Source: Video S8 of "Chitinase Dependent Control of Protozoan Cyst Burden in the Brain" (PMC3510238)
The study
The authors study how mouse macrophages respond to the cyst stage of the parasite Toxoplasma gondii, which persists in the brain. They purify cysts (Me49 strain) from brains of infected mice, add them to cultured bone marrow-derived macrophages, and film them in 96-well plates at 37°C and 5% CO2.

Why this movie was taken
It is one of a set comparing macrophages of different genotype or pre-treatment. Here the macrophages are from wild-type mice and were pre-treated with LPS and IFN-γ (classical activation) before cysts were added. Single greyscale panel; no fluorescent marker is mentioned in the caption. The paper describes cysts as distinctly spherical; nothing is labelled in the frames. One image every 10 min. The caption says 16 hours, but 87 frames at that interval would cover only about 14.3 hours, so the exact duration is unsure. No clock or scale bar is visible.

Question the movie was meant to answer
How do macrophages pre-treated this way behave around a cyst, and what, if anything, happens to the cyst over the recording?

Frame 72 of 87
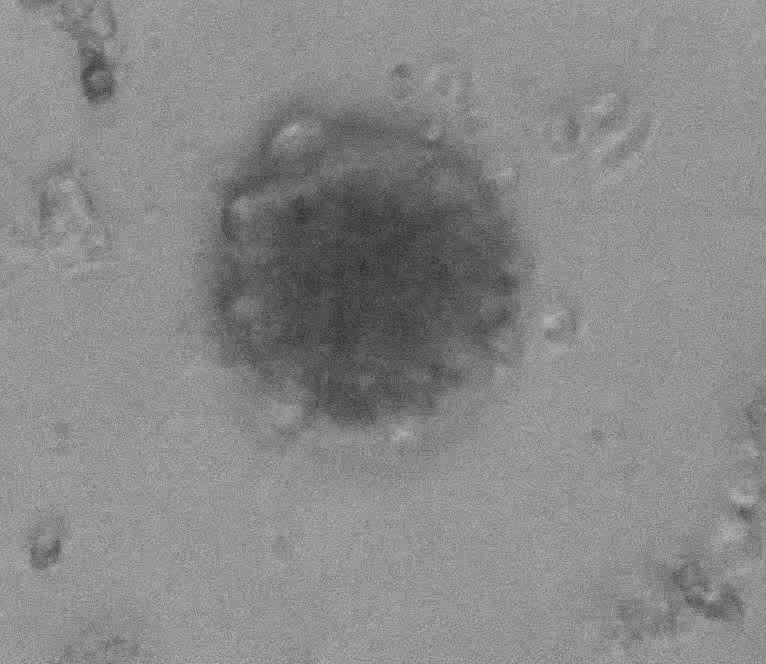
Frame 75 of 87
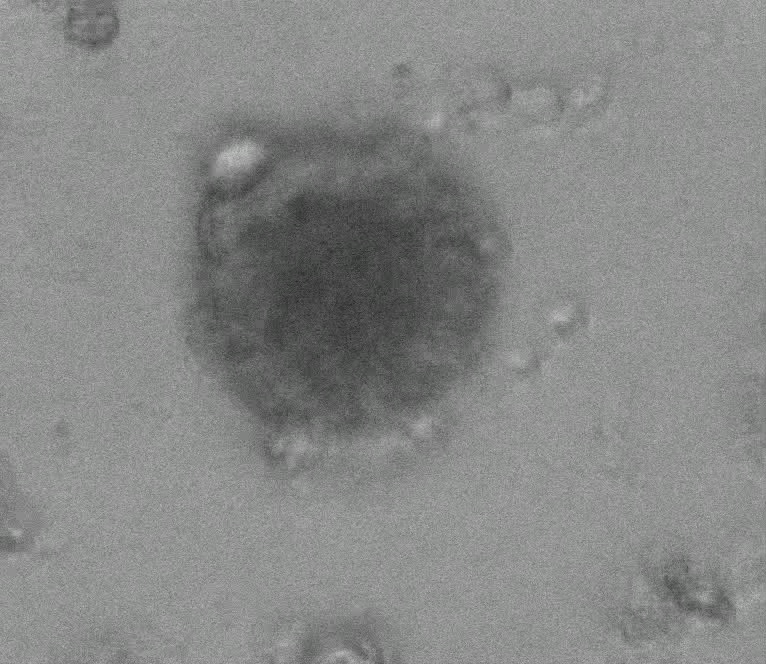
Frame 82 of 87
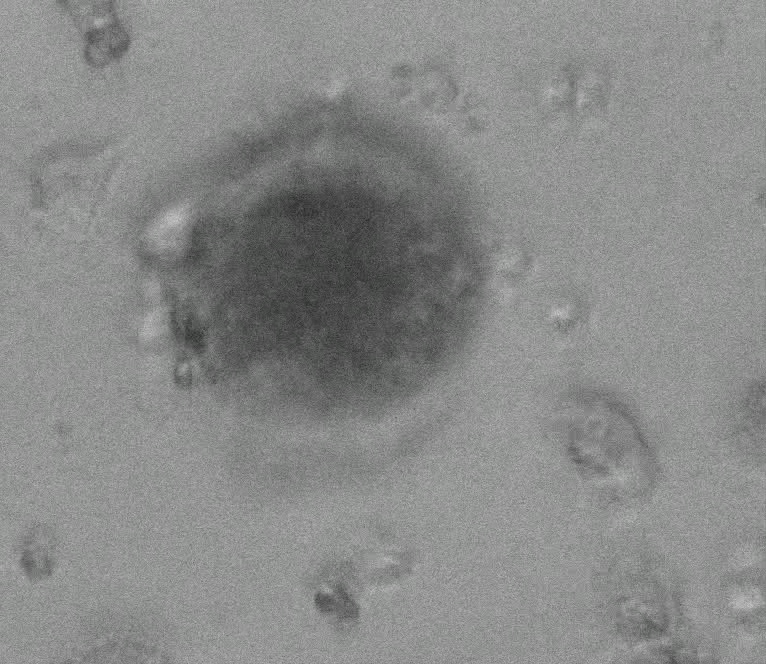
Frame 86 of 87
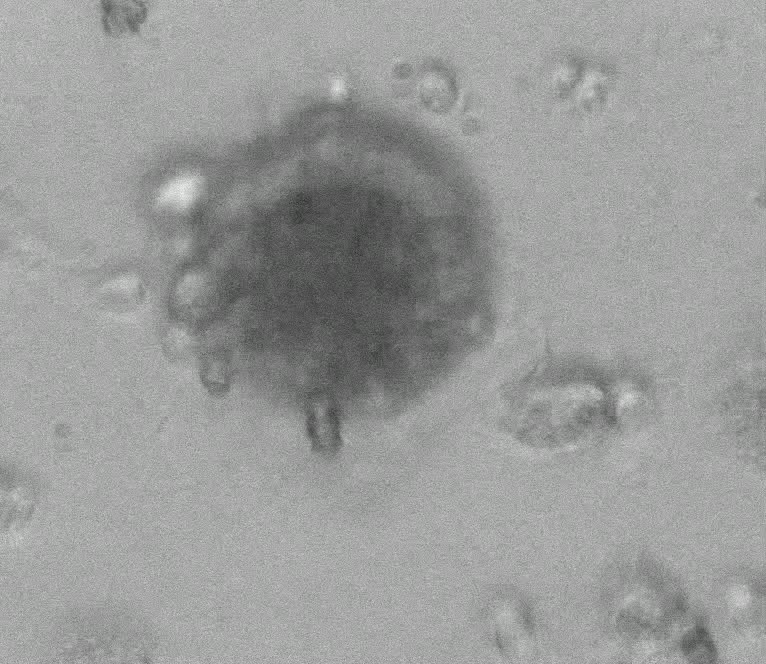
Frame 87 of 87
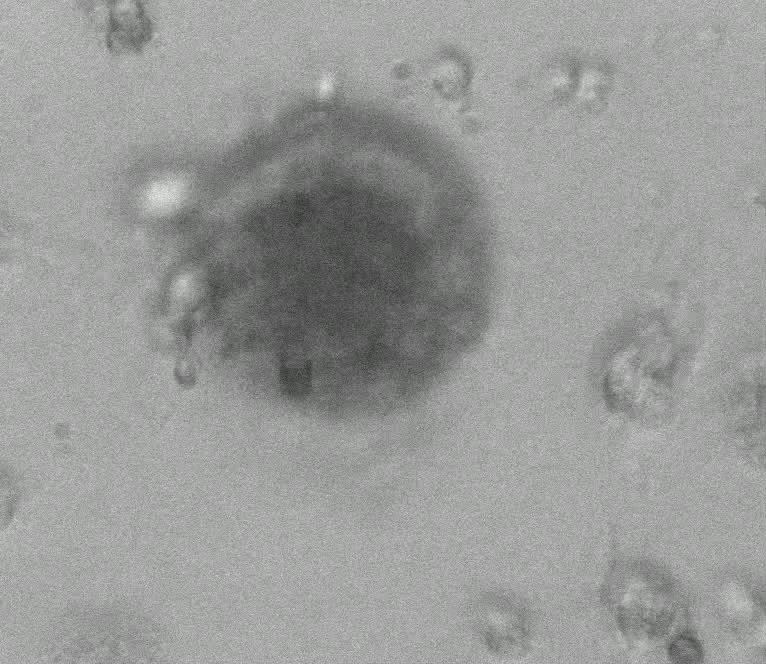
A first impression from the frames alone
The cyst appears to rotate together with its attached coat, then stops abruptly. Frames: between 75 and 79 the bright body slides from the upper left down the left flank, a small dot crosses the top and a body on the right climbs, all in the same sense. The notes also find about 20 degrees of rotation in the core mottling, then none for 30 minutes. Inference: cells crawling over a fixed sphere would not turn the interior, so macrophages may roll a target too large to engulf, which would expose fresh wall to them.

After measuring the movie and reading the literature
A macrophage-coated Toxoplasma cyst turns, then stops
In one movie, a parasite cyst with macrophages attached turned by at least 30 degrees in 50 minutes, its centre and rim together, then paused and rocked back and forth; what drove the turning was not tested.

Two tests that the full claim needs could not be run: labels that separate cyst interior from overlying macrophages, and a block of macrophage force. So the cause is inferred, and the sustained turn rests on one cyst.

The question was whether the cyst turns as a body or cells merely crawl round it. I measured the central mottling and the coated rim separately, so that one could contradict the other. From frame 73 to 78, 5 of 5 steps are counter-clockwise in both, summing to 32.5 degrees in the core and 31.5 in the rim. Step 72-73 would raise this to 43 and 40, but its core score is at chance. The bright body on the left, the dot over the top and the body on the right move in the same sense. The core then nearly stops for 30 minutes (2 degrees; rim 5). The reader missed a 9-degree reversal at 82-83 and a 7-degree return at 84-85. Core and rim agree over 70 of 86 pairs, r = 0.87. Debris stays put while the cyst shifts about 38 pixels left.

Some measurements are less kind. Several single core steps beat a near-zero turn only slightly, and some multi-frame checks outside 73-78 disagree between core and rim.

In 1 of 1 macrophage-free movie (S2) no step exceeds 1 degree in 69 pairs, though that cyst is much smaller. In S7 (AMCase-null macrophages) core and rim rock together by up to 8.5 degrees in 29 well-scored pairs (r = 0.84), but a looser cut-off gives r = 0.14. S4 and S6 could not be scored, and S9 had no spherical cyst. A sustained turn was seen in no other movie.

The simplest account, at 65%, is uneven pulling by attached macrophages on a loosely held sphere; reversals and the simultaneous shift fit changing traction. The main rival, 20%, is a sliding shell whose cells supply the core texture. Unchanged core contrast is weak evidence against it. That rolling exposes fresh wall is untested.

The source paper reports macrophages 'pulling at the cyst wall' but no rotation; its Figures 4 and 5 show stills, survival and chitinase activity. Supplementary Figures S6 and S7 were not opened. Macrophages folding hyphae (PMC8053999) is a related case. What is new is only the bodily turning, its size and its reversals, an expected consequence of the reported pulling.

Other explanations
1. A macrophage shell slides over a still cyst and overlying cells supply the core texture: about 20%. Against: core contrast is the same in frame 1 (3.2) and frame 78 (3.1); core and rim steps match; a dark spot in the upper core turns with the rim. For: core contrast is near background (2.0-3.7), so equal contrast is weak evidence, and transmitted light sums all layers.
2. Passive turning from fluid or plate disturbance or bumping neighbours: about 12%. Against: debris stays put, S2 still, motion spread over successive steps. For: images 10 min apart cannot show a cause.
3. Bradyzoite motion inside the cyst: about 1%; a joint turn of coat and core does not fit.
4. Drift or measurement artefact: about 2%; mismatched-pair, synthetic and most multi-lag checks argue against it, though some multi-lag pairs disagree.

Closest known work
Nearest opened: PMC3510238 (source; passages and Figs 4-5 read): same cysts and macrophages, reports pulling on the wall. Left as new: that the cyst turns bodily, by how much, in bouts with reversal, in one movie. PMC8053999 (opened, keyword passages only): macrophages fold Candida hyphae; shared idea of force on an awkward target, but folding of an internalised filament, not turning an outside sphere. Not opened, abstracts only: PMC5335560, attached sperm rotate mouse eggs, the same kind of event with a flagellar drive; PMC12256248, neutrophil swarming on hyphae too large to engulf, no target rotation in the abstract. Nine searches in all gave no report of macrophages turning a Toxoplasma cyst; the search covers titles and abstracts only.

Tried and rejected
Stage drift (static speck); repeated frames; chance correlation. Two scripts failed and were rerun. Whole-movie cumulative angle dropped: failed core pairs gave false jumps of -47.5 and -42 deg after frames 10 and 22, and core and rim totals part company. S6 and S4: scores about equal to the null. In S6 bright bodies seem to circle counter-clockwise in frames 6-10 by eye; not claimed as cyst rotation. Early S7 frames mostly at chance; S7 net angle not used because core and rim differ (21.5, 6), and its r falls to 0.14 at the looser cut-off.

